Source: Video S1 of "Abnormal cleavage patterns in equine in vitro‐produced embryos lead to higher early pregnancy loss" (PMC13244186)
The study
The authors retrospectively examine time-lapse recordings of horse embryos made for a clinical programme. Oocytes were collected from mares by transvaginal aspiration, matured in vitro, fertilised by intracytoplasmic sperm injection (ICSI) with frozen-thawed stallion sperm, and cultured. Features of early development are compared with embryo fate and with pregnancy records after transfer.

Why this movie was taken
It is an example for the scoring of the first mitotic division, which a blinded reviewer classified from the recordings. It shows one zygote, cultured individually in a time-lapse incubator (MIRI TL, 38.2°C, 5.8% CO2, 5% O2). The image is a single greyscale panel without fluorescent markers; there is no experimental treatment. A clock at lower right runs from 9.9 h to 21.8 h, presumably hours after ICSI (not stated). The frame interval is not stated and there is no scale bar. The UC Davis logo is an overlay.

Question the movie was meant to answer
How do the zygote's shape and contents change over the recording, and how does any division proceed?

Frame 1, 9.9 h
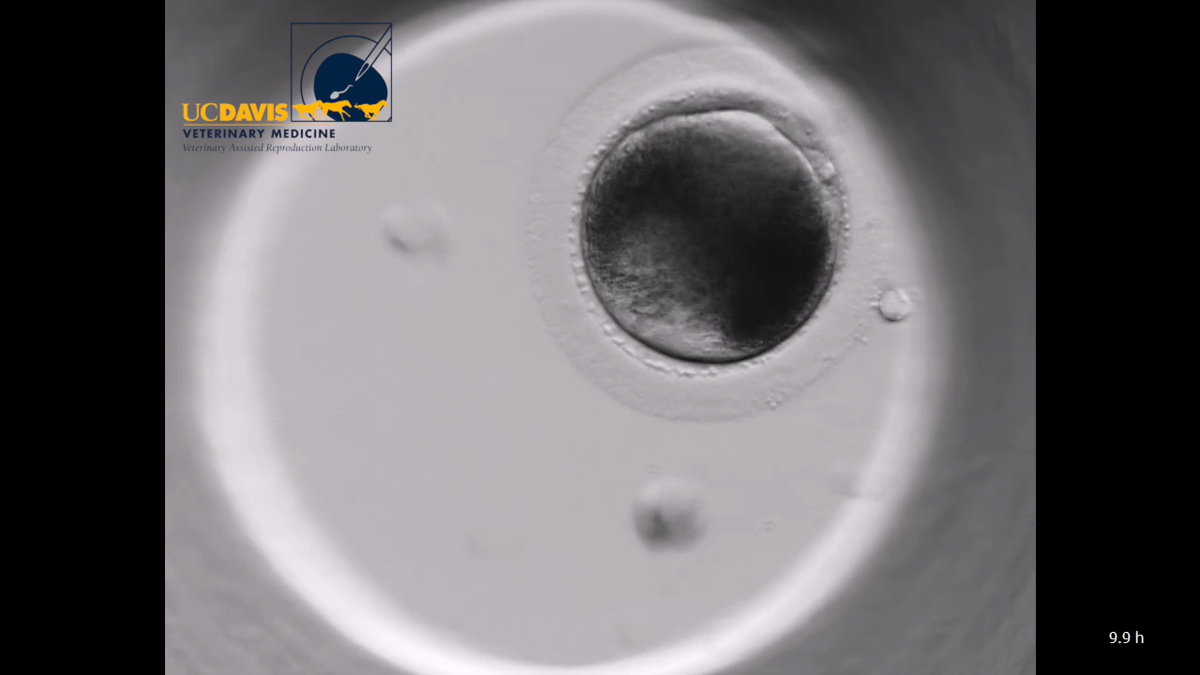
This is a one-cell horse zygote, still undivided at 9.9 h and presumably in the pronuclear stage. Its dense cytoplasm is rich in lipid droplets, which absorb and scatter light and make the cell nearly opaque. The lipid and organelles are unevenly distributed: one side is almost black, while paler, lipid-poor cytoplasm lies toward the opposite side and in a cap beneath the membrane. The thick, clear zona pellucida encloses the cell, and the narrow perivitelline space holds many small granules or vesicles. A small body lying where this space widens, beside the pale cap, is probably a polar body or its fragments. The small round body at the outer zona may be a leftover cumulus cell.

After ICSI, the sperm normally activates the egg through calcium oscillations, meiosis finishes and two pronuclei form. Sperm-derived centrosomal material is thought to organise the microtubules that bring them together. After DNA replication, the pronuclear envelopes break down, a spindle forms and an actomyosin ring cleaves the cell. No pronuclei can be made out here, but the lipid could easily hide them.

The smooth, round outline shows no furrow. The recording will test whether the contents reorganise before cleavage, and whether division yields two even cells or proceeds abnormally.

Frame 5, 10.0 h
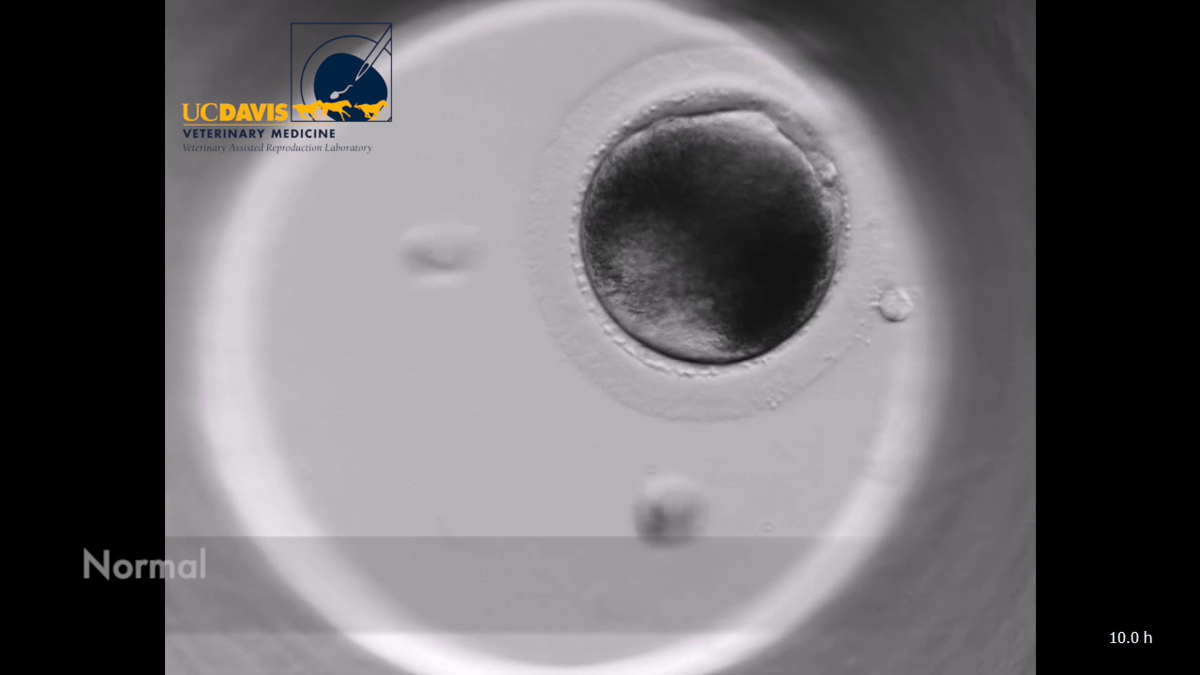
The zygote remains in its one-cell stage, and the only hint of activity is at its pale cap. Over roughly ten minutes the membrane there goes from a gentle curve to a slightly flatter, more angular contour near the presumed polar body, and the perivitelline space above it opens a little. This may be the actomyosin cortex changing its tension locally, since in other mammalian zygotes the cortex shows small contractions long before cleavage. A slight roll of the cell or a change of focus could look the same, so the shape must persist or move before it counts as an event.

Inside, the lipid-rich dark side and the paler opposite side keep their places, so there is no sign of large-scale reorganisation for spindle assembly. The flattening is confined to one side and does not pinch inward, so it is not a cleavage furrow. The "Normal" caption is presumably the reviewers' score for the coming division, not evidence from this interval.

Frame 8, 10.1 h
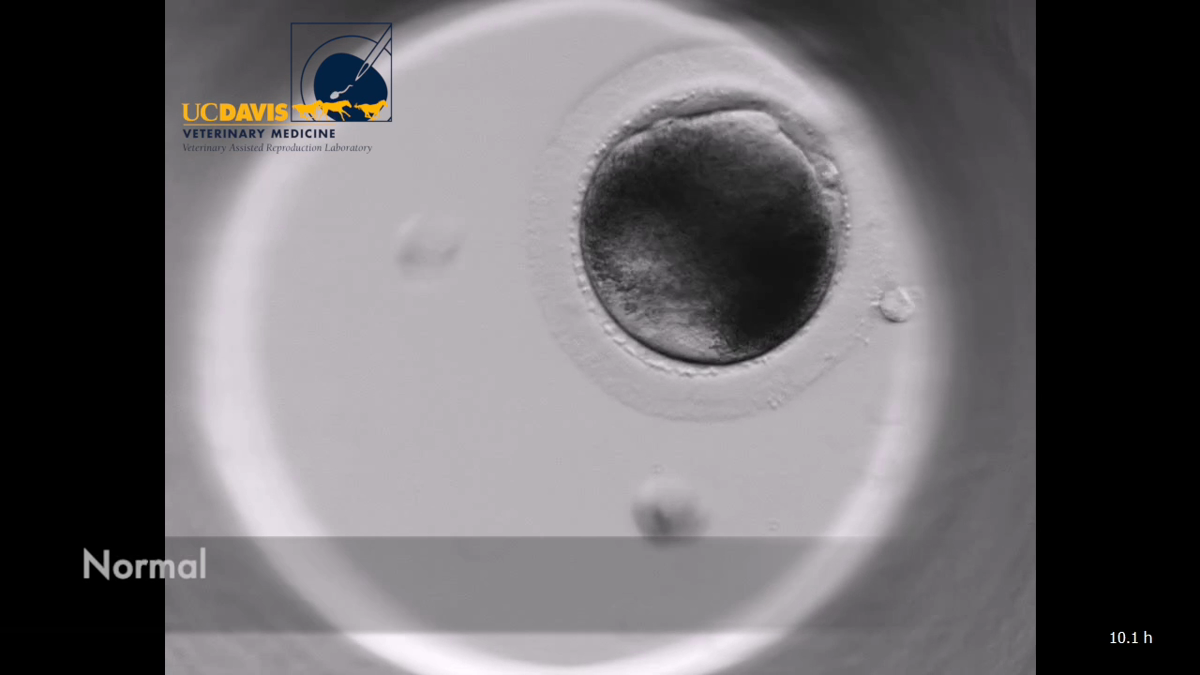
The zygote's cortex still seems to be active: the flattening at the pale cap has persisted and spread rather than relaxing. The membrane now runs in straighter segments with blunt corners, and the gap beneath the zona reaches further around the shoulder away from the presumed polar body. The zona and its attached cell stay in place and equally sharp, which makes drift or a focus change less likely, though a slight roll of the cell inside the zona remains possible. Local actomyosin tension pulling the surface inward is probably the cause.

The cytoplasm is shifting modestly too. The pale cap looks slightly deeper, and the grain of the paler opposite side has rearranged, while the densest lipid keeps its place. Cortical contraction could stir the contents this way, as in mouse zygotes, where actomyosin drives cytoplasmic movements after fertilisation. No furrow has formed, and these changes alone do not show that mitosis has begun.

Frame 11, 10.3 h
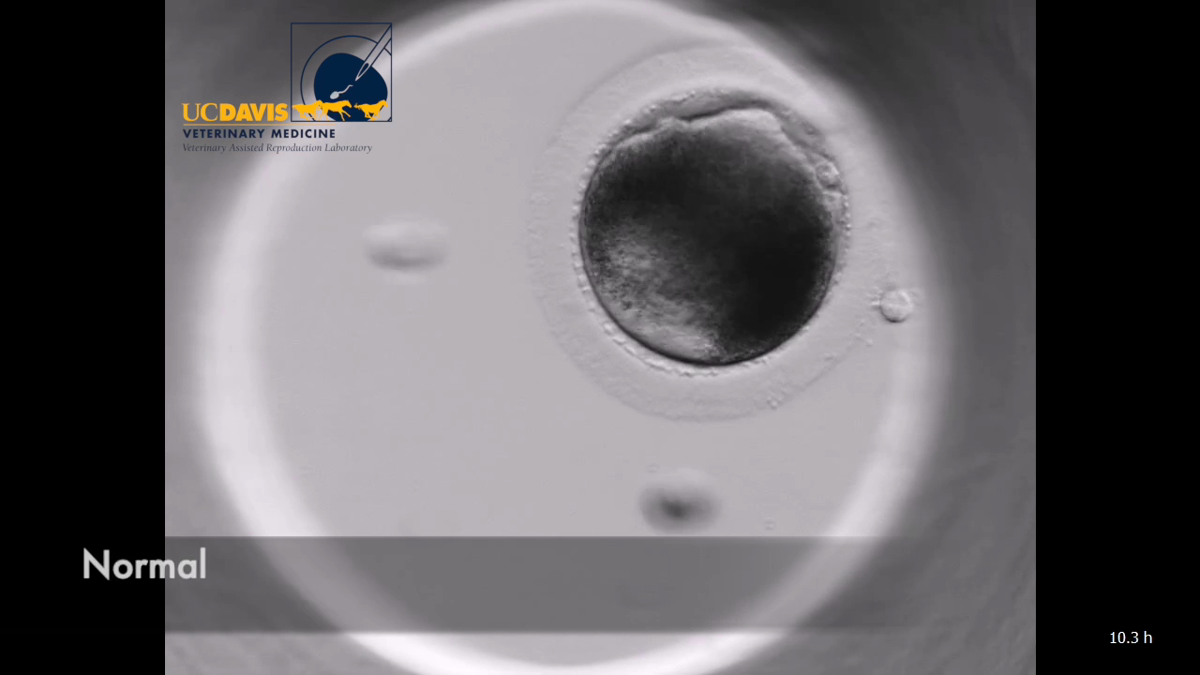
The zygote's cortex has gone from flattening to buckling inward. Over about ten minutes the membrane at the edge of the pale cap sinks progressively into a shallow dent, leaving the clear cap as a low, blunt hump between the dent and the sloping shoulder near the presumed polar body. The perivitelline space widens above the dent, while the rest of the cell stays round against the zona. A steady, one-sided change in an unmoved zona favours real deformation over a focus change, probably from local actomyosin contraction or a softer patch of cortex yielding to tension elsewhere.

The dent is broad and has no partner on the opposite side, so it is not convincing as a cleavage furrow, though a one-sided start cannot be excluded yet. The grain in the paler opposite region keeps shifting slightly while the dense lipid largely holds its place, so the cytoplasm is being stirred, not visibly partitioned. Whether the dent relaxes or deepens should separate a cortical contraction from early cytokinesis.

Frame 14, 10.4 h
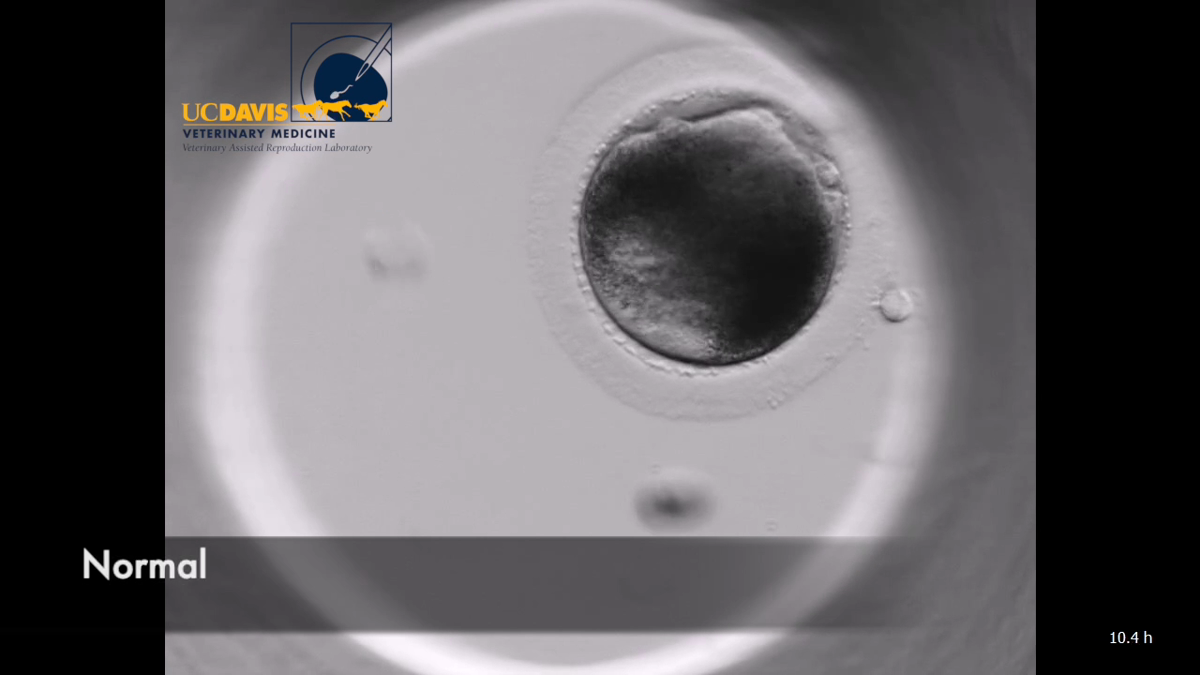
The zygote holds its cortical deformation instead of relaxing it or pinching further. The dent at the edge of the pale cap is about as deep as before, but its flank away from the presumed polar body now sits slightly lower and straighter, leaving the cap as a more angular hump. Broadening without deepening, and still with no indentation opposite, favours a sustained cortical contraction over early cytokinesis, where a furrow would be expected to narrow and advance.

The contents are still being rearranged. Pale streaks in the lipid-poor region have changed pattern, and the cytoplasm just beneath the cap looks slightly paler, as if lipid were moving away from that cortex. The densest lipid stays put. Actomyosin-driven flow or microtubule-based organelle transport could both do this, although a small roll of the cell would also alter the grain. No pronuclei or spindle region can be made out, so the cell-cycle stage remains unknown.

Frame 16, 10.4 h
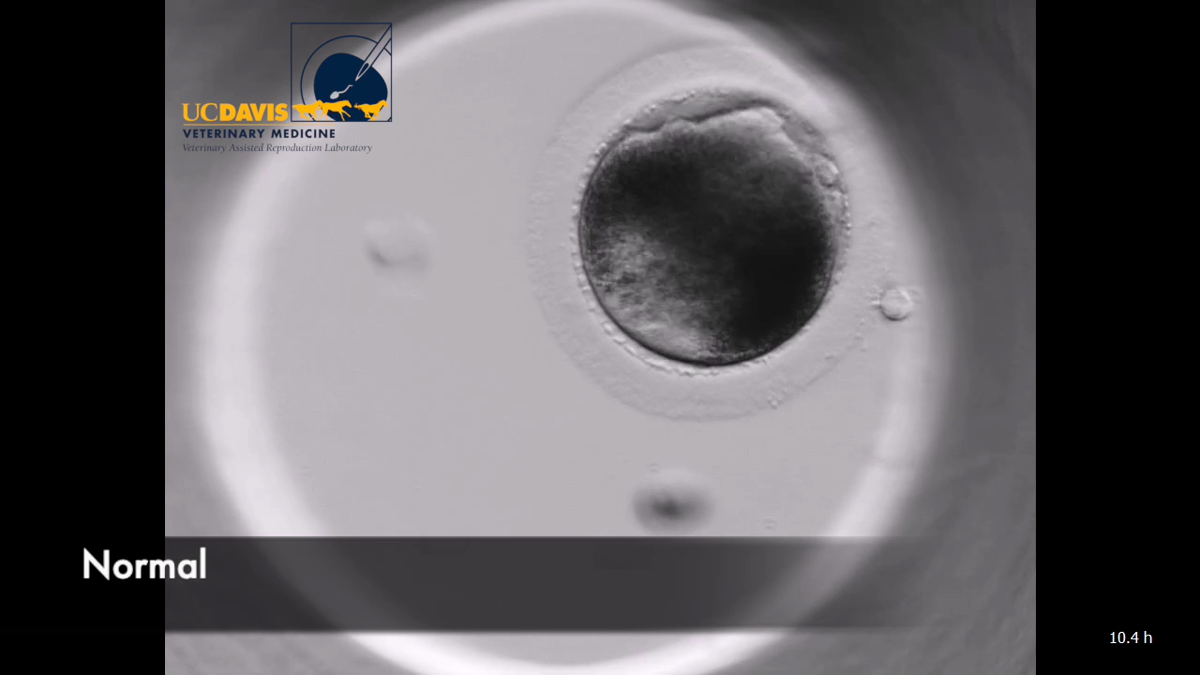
The zygote keeps its cortical deformation with only a slight advance, over an interval too short to change the clock reading. The membrane flank away from the presumed polar body sits marginally lower, so the perivitelline space above it is a little wider. The blunt hump of the pale cap stays in place. The dent neither narrows nor gains a partner on the opposite side, which again fits sustained cortical tension better than a closing cytokinetic ring.

The cytoplasm is not just stirred in place but drifts in one direction. Over the half hour since 9.9 h, its grain has slid roughly 10° around the cell, from the lipid-poor side past the dent and cap toward the presumed polar body, while the densest lipid side has turned only about 2-4° and the zona has not moved. A rigid roll would carry everything equally, so part of this is probably internal flow, driven by cortical actomyosin or microtubule motors; rolling may add the smaller common part. The contents are not yet sorted into two halves, and the nuclear stage remains hidden.

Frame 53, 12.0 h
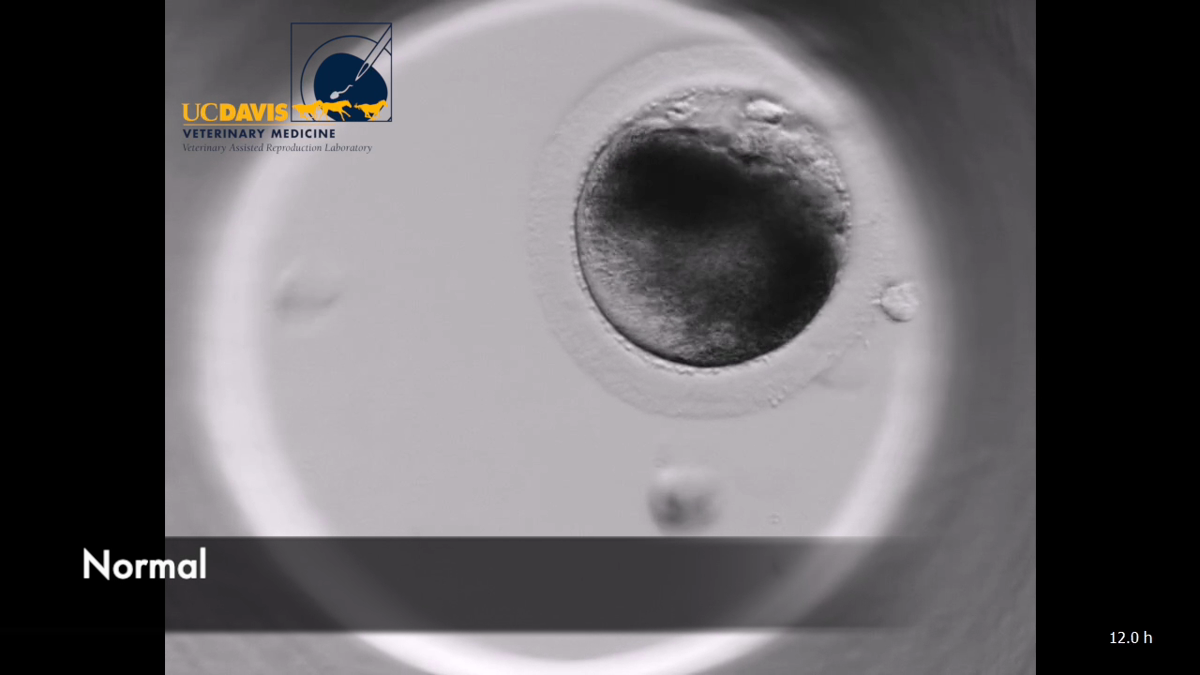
The zygote appears to be shedding its lipid-poor cap: clear cytoplasm pinches off into the perivitelline space while the lipid-rich body stays undivided. First the blunt hump rounds into a refractile body and the membrane beside it becomes ragged. Pale, granular material then fills the widening gap above a sloping, retreating boundary, and finally breaks into vesicles along the shoulder. Cortical actomyosin probably drives this as blebbing and pinching. Other zygotes recorded in this study also flatten on one side and then shed vesicles before cleaving, so the earlier dent was probably its onset, not just sustained tension. So much material, on this timescale, makes a polar body unlikely.

Between about 10.8 and 11.2 h a faint, round, mottled body, about a seventh as wide as the space inside the zona, shows in the pale cytoplasm beneath the cap before being lost from view. It could be a pronucleus, but a vacuole or a ring of organelles would look the same.

The one-way drift of cytoplasm toward the shedding side continues for a further 15-25°, and the lipid no longer holds its place: a dense mass gathers beneath the shedding side, while the centre becomes paler. Cortical flow or microtubule transport could do this. The opposite surface stays smooth, which argues against general fragmentation, and no cleavage furrow is visible.

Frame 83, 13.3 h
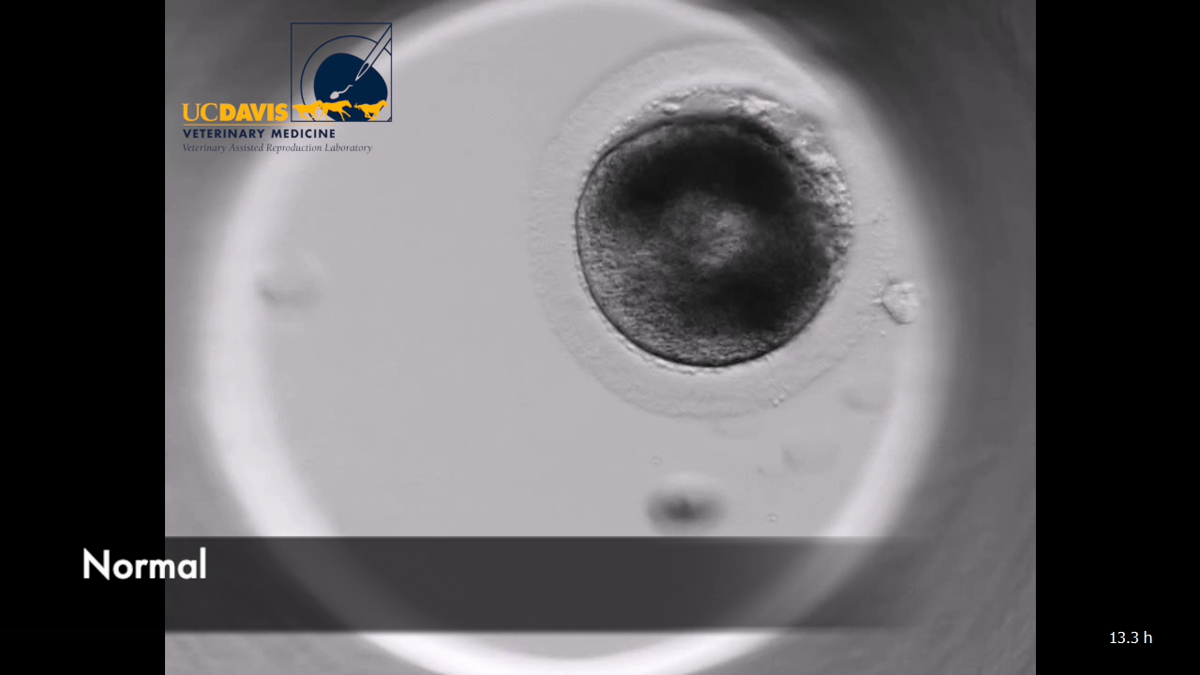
The zygote has moved from shedding cytoplasm to rounding up and reorganising its contents around a central clear zone. The ragged, sloping boundary becomes smoother and more convex, and the lipid-rich body bulges back toward the zona. The shed material is left as a packed crescent of vesicles along the shoulder. This suggests that extrusion has largely ended and cortical tension has evened out, though some material may have been taken back.

Inside, the diffuse pale centre steadily sharpens, enlarges and becomes more central. Dense lipid now arches around it on the shedding side, while the formerly pale far side grows more evenly granular. The clear zone is probably where the pronuclei are coming together, with microtubules positioning them as lipid is displaced outward. In cattle and pig zygotes, lipid likewise hides the pronuclei, so an early spindle region remains possible. Rolling alone would not readily explain a newly defined centre. No furrow is visible, so cytokinesis has not begun.

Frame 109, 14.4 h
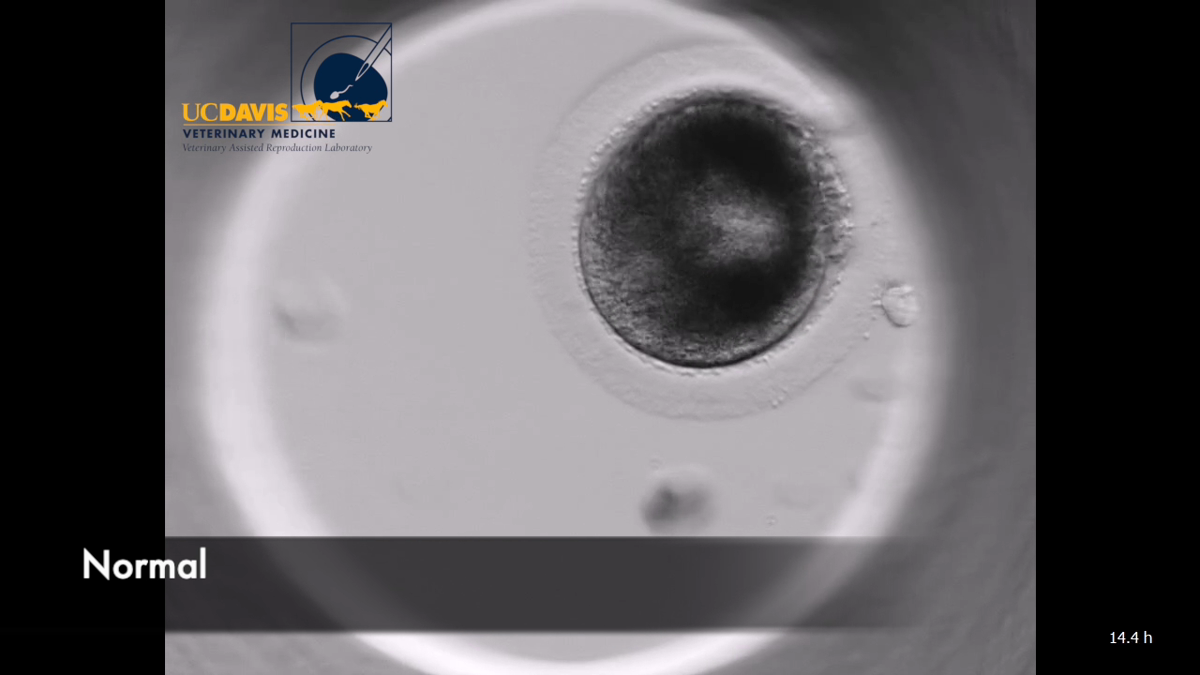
The zygote refills the shoulder where it shed cytoplasm while its clear zone moves off-centre toward that side. The cell body shifts as it rounds, so it now presses less closely to the zona on the flank away from the vesicles. The extruded vesicles end up in a thinner crescent nearer the attached outer cell. They are probably being squeezed around the perivitelline space, although some may be breaking down or leaving focus.

Inside, the clear zone first stretches sideways and blurs, then settles nearer the vesicles, with lipid dense on either side and only a thin dark band separating it from the cortex there. The earlier drift to a central position therefore did not last. Microtubules could be carrying the pronuclei or an early spindle with this lipid-poor region, but cytoplasmic flow could do the same. The crescent and upper lipid mass shift the same way around the cell, but the grainy cytoplasm on the flank away from the vesicles turns roughly 5-15° the other way. Rolling of the whole cell is therefore unlikely to explain the rearrangement. No furrow is visible, and the zygote remains one cell.

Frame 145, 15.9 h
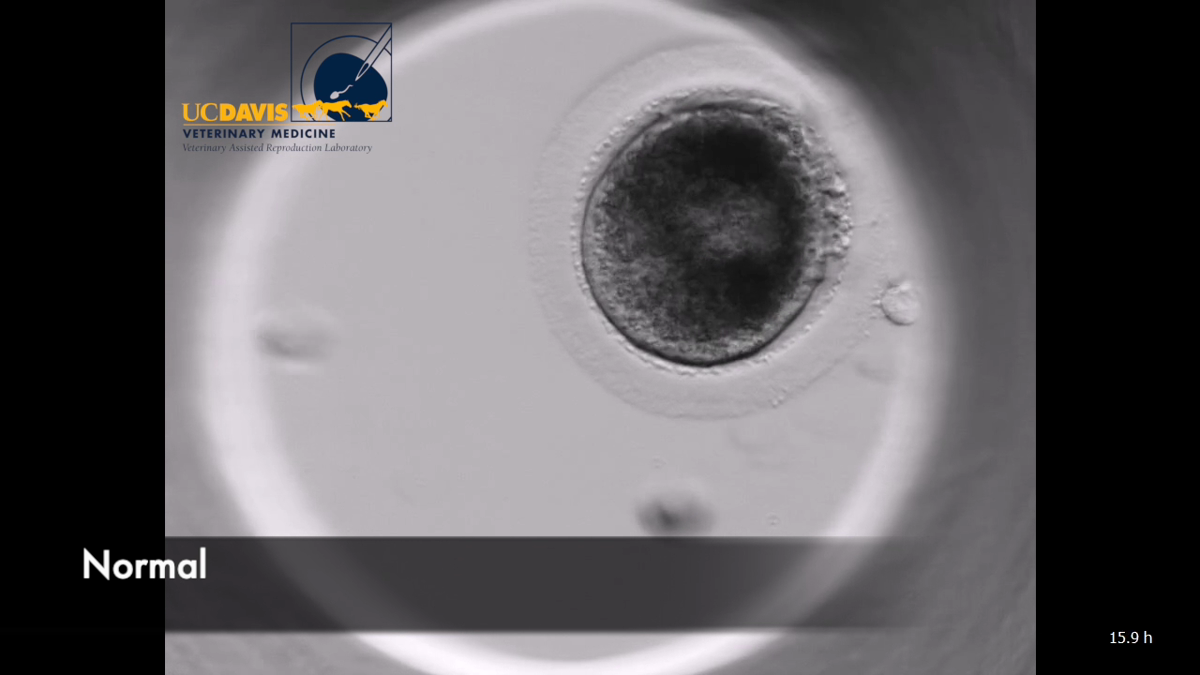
The zygote draws its lipid-rich cytoplasm inward, leaving a paler, granular rim beneath much of the membrane, while its clear zone loses definition. The clear zone stays bright and close to the shedding side until about 14.9 h. It then dims, and by 15.9 h it is a patchy, more central area with blurred edges. Human zygotes form a similar cortical halo at the pronuclear stage, when organelles move inward along microtubules, so that may be happening here. The fading could mean that pronuclear envelopes are breaking down, but lipid moving across the zone or a small focus change could hide it equally well.

From about 15.1 h the cell surface also pulls away from the zona on the shedding side, and the vesicle crescent becomes thicker and coarser. The rounding I called finished was therefore temporary. Renewed cortical contraction is likely, perhaps with further shedding, although the wider gap may simply expose older vesicles. There is still no cleavage furrow.

